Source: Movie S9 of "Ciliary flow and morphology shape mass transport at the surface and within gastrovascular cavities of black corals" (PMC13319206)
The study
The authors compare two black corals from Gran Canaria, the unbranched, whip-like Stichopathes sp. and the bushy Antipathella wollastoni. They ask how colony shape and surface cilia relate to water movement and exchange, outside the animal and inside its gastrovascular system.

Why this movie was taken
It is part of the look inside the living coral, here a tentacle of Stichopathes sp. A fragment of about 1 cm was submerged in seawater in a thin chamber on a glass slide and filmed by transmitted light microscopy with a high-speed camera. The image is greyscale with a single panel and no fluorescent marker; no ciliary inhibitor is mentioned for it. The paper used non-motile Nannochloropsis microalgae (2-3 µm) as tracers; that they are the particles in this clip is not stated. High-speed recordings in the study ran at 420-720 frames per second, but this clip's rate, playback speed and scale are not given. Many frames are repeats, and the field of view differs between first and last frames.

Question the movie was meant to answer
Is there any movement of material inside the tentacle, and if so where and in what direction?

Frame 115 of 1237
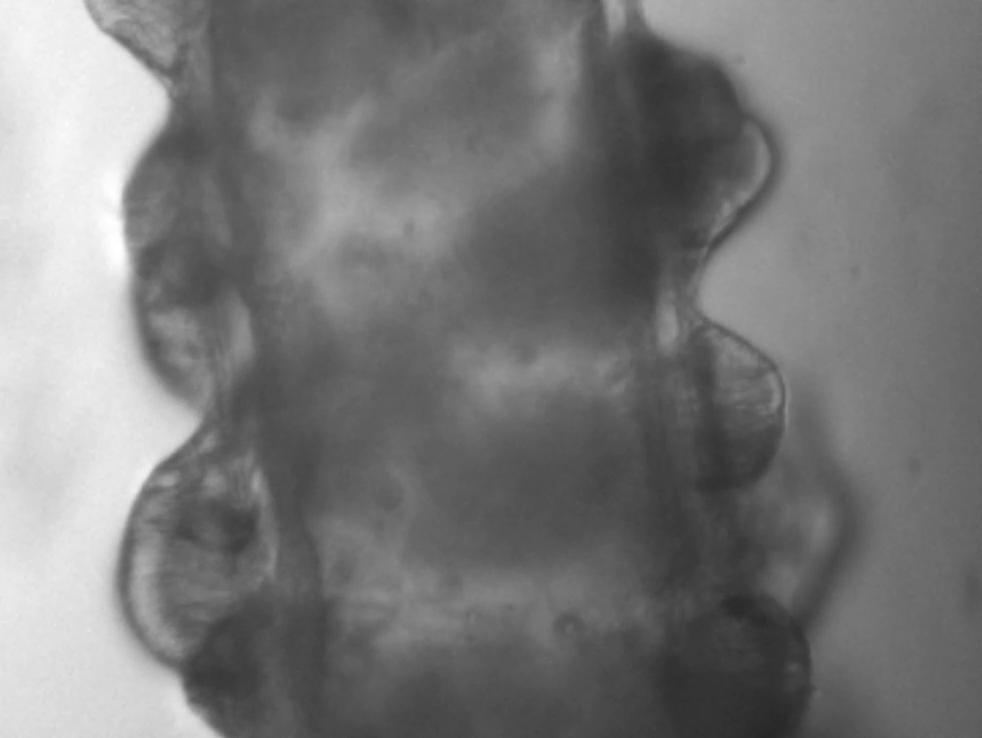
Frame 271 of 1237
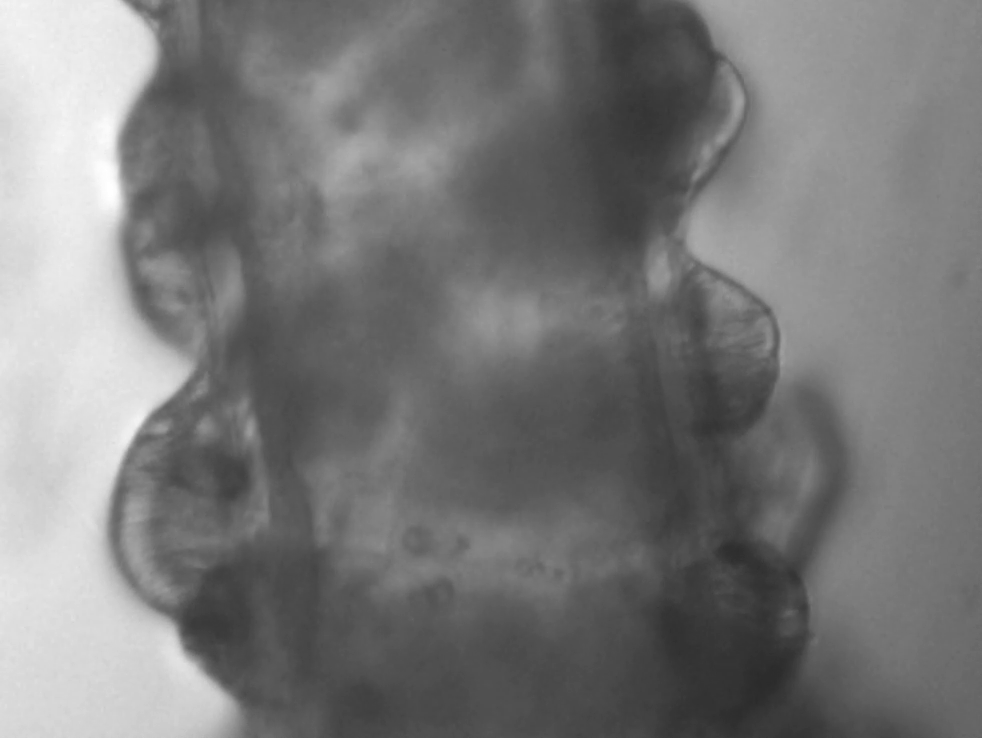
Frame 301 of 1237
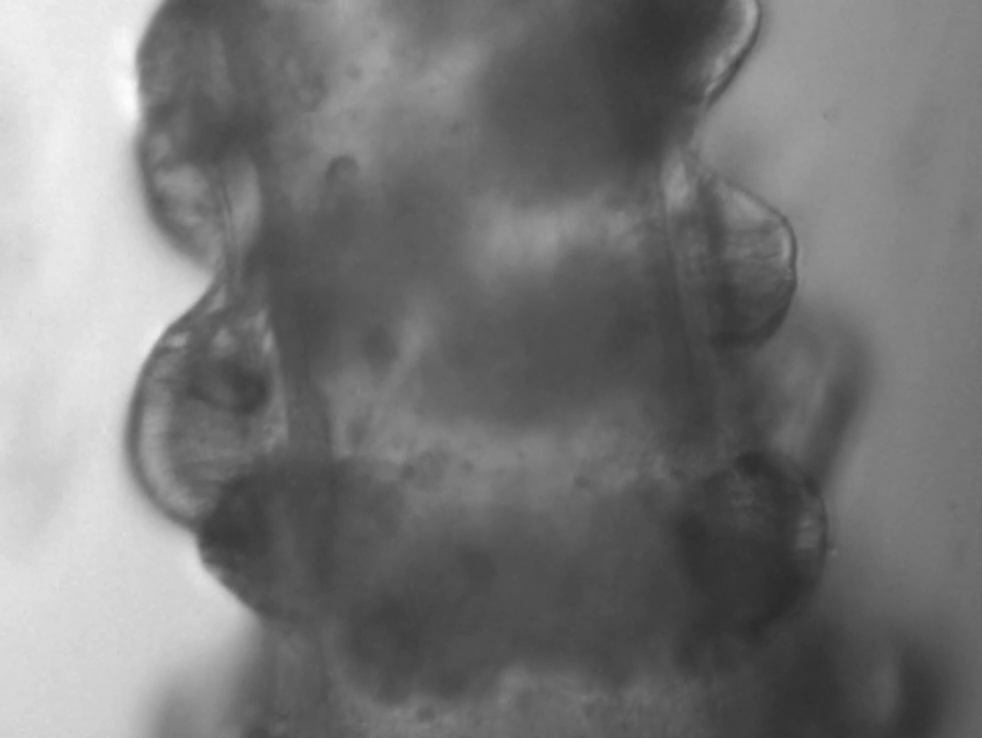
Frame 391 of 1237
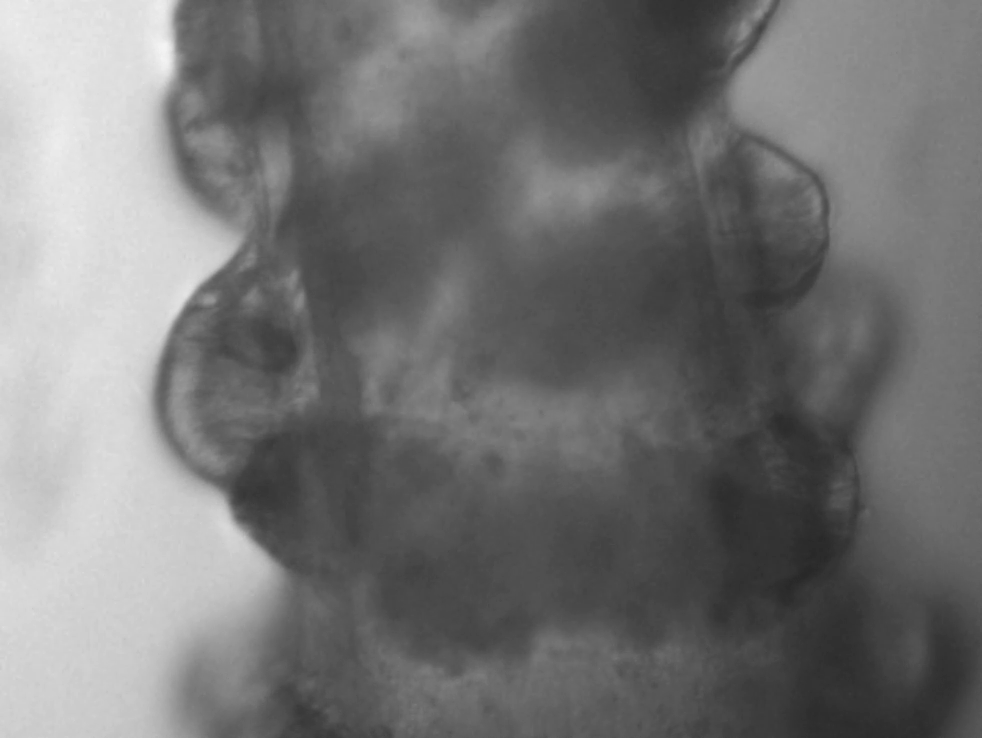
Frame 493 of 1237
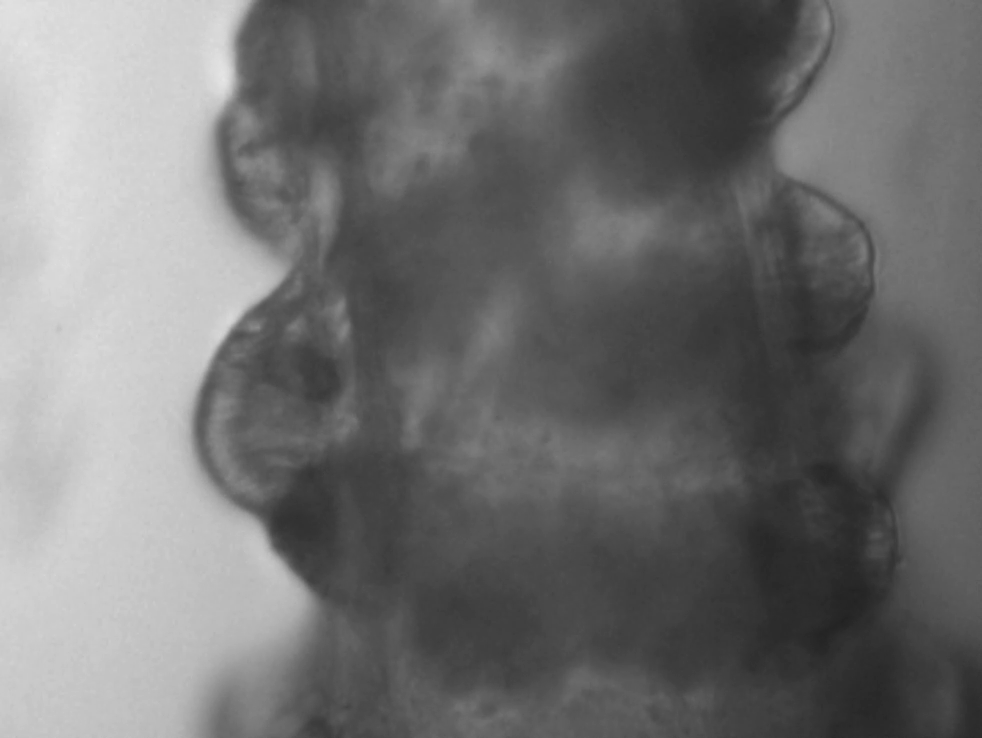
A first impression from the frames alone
The fast midline stream may be passive backflow, with cilia driving the slow wall lane the other way. Seen: the faster lane is central, and the fluid beside the gastrodermis moves more slowly the opposite way. Knowledge: cilia on a wall push the adjacent fluid, and in a closed tube pressure forces a counter-stream along the axis. Inference: if cilia line the whole circumference, their effective stroke would point away from the dark wart pair, opposite to the most conspicuous traffic, so the obvious stream would not reveal beat direction. The alternative is uneven ciliation, with different sectors of the wall beating in opposite directions. No cilia are resolved.

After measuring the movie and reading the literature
Opposite core and edge streams inside a tentacle
Inside one living black coral tentacle, particles in the core run one way and particles near its side walls run the other, which could be wall cilia pushing fluid up a closed tube with a return down the middle, but a speed test does not fit simply and no internal cilia are seen.

The test that would settle this, stopping or imaging the cilia inside the tentacle, cannot be done on this movie, and the speed test that could be done went against the simple form of the idea. The opposite streams are seen; their cause is untested.

The fragment drifts and tilts, so I aligned frames to the tissue, removed the static background and measured velocity across the lumen. The core runs mainly down the image and the edges run up. Reversed lanes lie inside both walls in 3 of 4 time windows; in the first only the right lane is clearly inside. Core speed peaks at 10.5-11.5 half-pixels per three frames and edge speed at 4.5-8.5. Signals reach 0.35, against at most 0.047 with time shuffled. Single particles draw the same opposite lines in kymographs. Simple blob tracking largely missed the upward lanes, so the pattern rests on correlation and kymographs.

The midline is not one clean stream. In 3 of 4 windows a strip near mid-width runs mainly up, and late in the movie the downward zone is narrow and off-centre.

Fluid in a blind tentacle must on average go out as much as it comes in. Cilia pushing edge fluid up would force a return down the core. The width of the downward zone fits in 3 of 4 windows, and the streams roughly balance, on a ring-weighted estimate, in 2 of 4. But a return forced by uniform wall drive cannot outrun the wall lane, and here the core is 1.3-2.6 times faster at its peak in 4 of 4 windows. Poor sampling near the wall may account for this: bins at or beyond the drawn walls are faster in one window. Cilia beating opposite ways in different sectors would explain it too, and near-surface focus shows mainly downward traffic on one side. I give wall drive with core return 0.45, of which uniform beating all round is 0.2, and sectors 0.35.

The other movies do not confirm it. In the A. wollastoni tentacle of Movie S8, 174 of 189 tracks run to the base, but 0 of 8 at the upper edge run to the tip; faint tipward lines are by eye only. Movie S10 shows only local loops around a blockage.

The paper reports bidirectional, cilia-driven flow in this movie and shades moving regions in Fig. 7, but I found no statement of which lane lies where. The principle is known from the zebrafish central canal. What is left is a lateral layout in one tentacle, and a caution that the obvious stream need not show the beat direction.

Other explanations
1. Sectored ciliation, different sectors beating opposite ways. For: lopsided, two-lobed profile; core faster than edges in 4 of 4 windows; downward traffic at near-surface focus. Against: lanes on both sides share one direction in 3 of 4 windows, simpler as one wall lane. About 0.35; a projection cannot exclude it.
2. Muscular squeezing or movement of the fragment. For: the tentacle moves and tilts. Against: opposite directions coexist within all 4 windows. About 0.05.
3. External flow, settling or convection. Against: a core with reversed edges is confined to the lumen. About 0.05.
4. Epidermal flow above or below seen through tissue. Movers concentrate between the inner bands, but not every mid-width track can be assigned a depth. About 0.07.
5. Drift, focus or alignment artefact. Against: opposite motions in the same frames, visible as particle lines, and shuffled controls of 0.026-0.047. About 0.03.

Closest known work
PMC6989091 (opened) is the nearest: in the zebrafish central canal cilia on one wall drive one lane, and zero net flux in a closed canal forces the other. Same principle, with model and mutant support; different animal, and two lanes rather than core and edges.
PMC13319206 (opened, source): same movie, reports bidirectional ciliary flow. What remains new is the lateral layout in one tentacle and the untested return-flow reading.
PMC9723675 (opened): coral live imaging; passages read concern gastrovascular entry, not tentacle lanes.
PMC7200650, PMC13111671, PMC4659590: search openings only (external ciliary flows; hydroid gastrovascular flow).
The source's refs 52, 53 and 70 on coral internal flow were not found in the open library, so earlier descriptions cannot be excluded.

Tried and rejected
Blob tracking: largely missed the upward lanes; perhaps it favours large dark particles, so its counts are reported but not used for the profile. Unnormalised correlation maps: same pattern but saturated. Slant-stack on S8: pinned to the smallest allowed shifts at the edges, probably static texture. S8 tracking for a tipward wall lane: 0 of 8 at the upper edge. Focus-through test: short and ambiguous, leaning downward at u 0.1-0.2. Frames 1081-1237: left out of the final profile because the right side was close to the frame edge. Tip direction in S9: not settled. An earlier draft miscounted the S8 tracks (182/168; correct 189/174) and named the wrong edge in the first window; both are corrected.

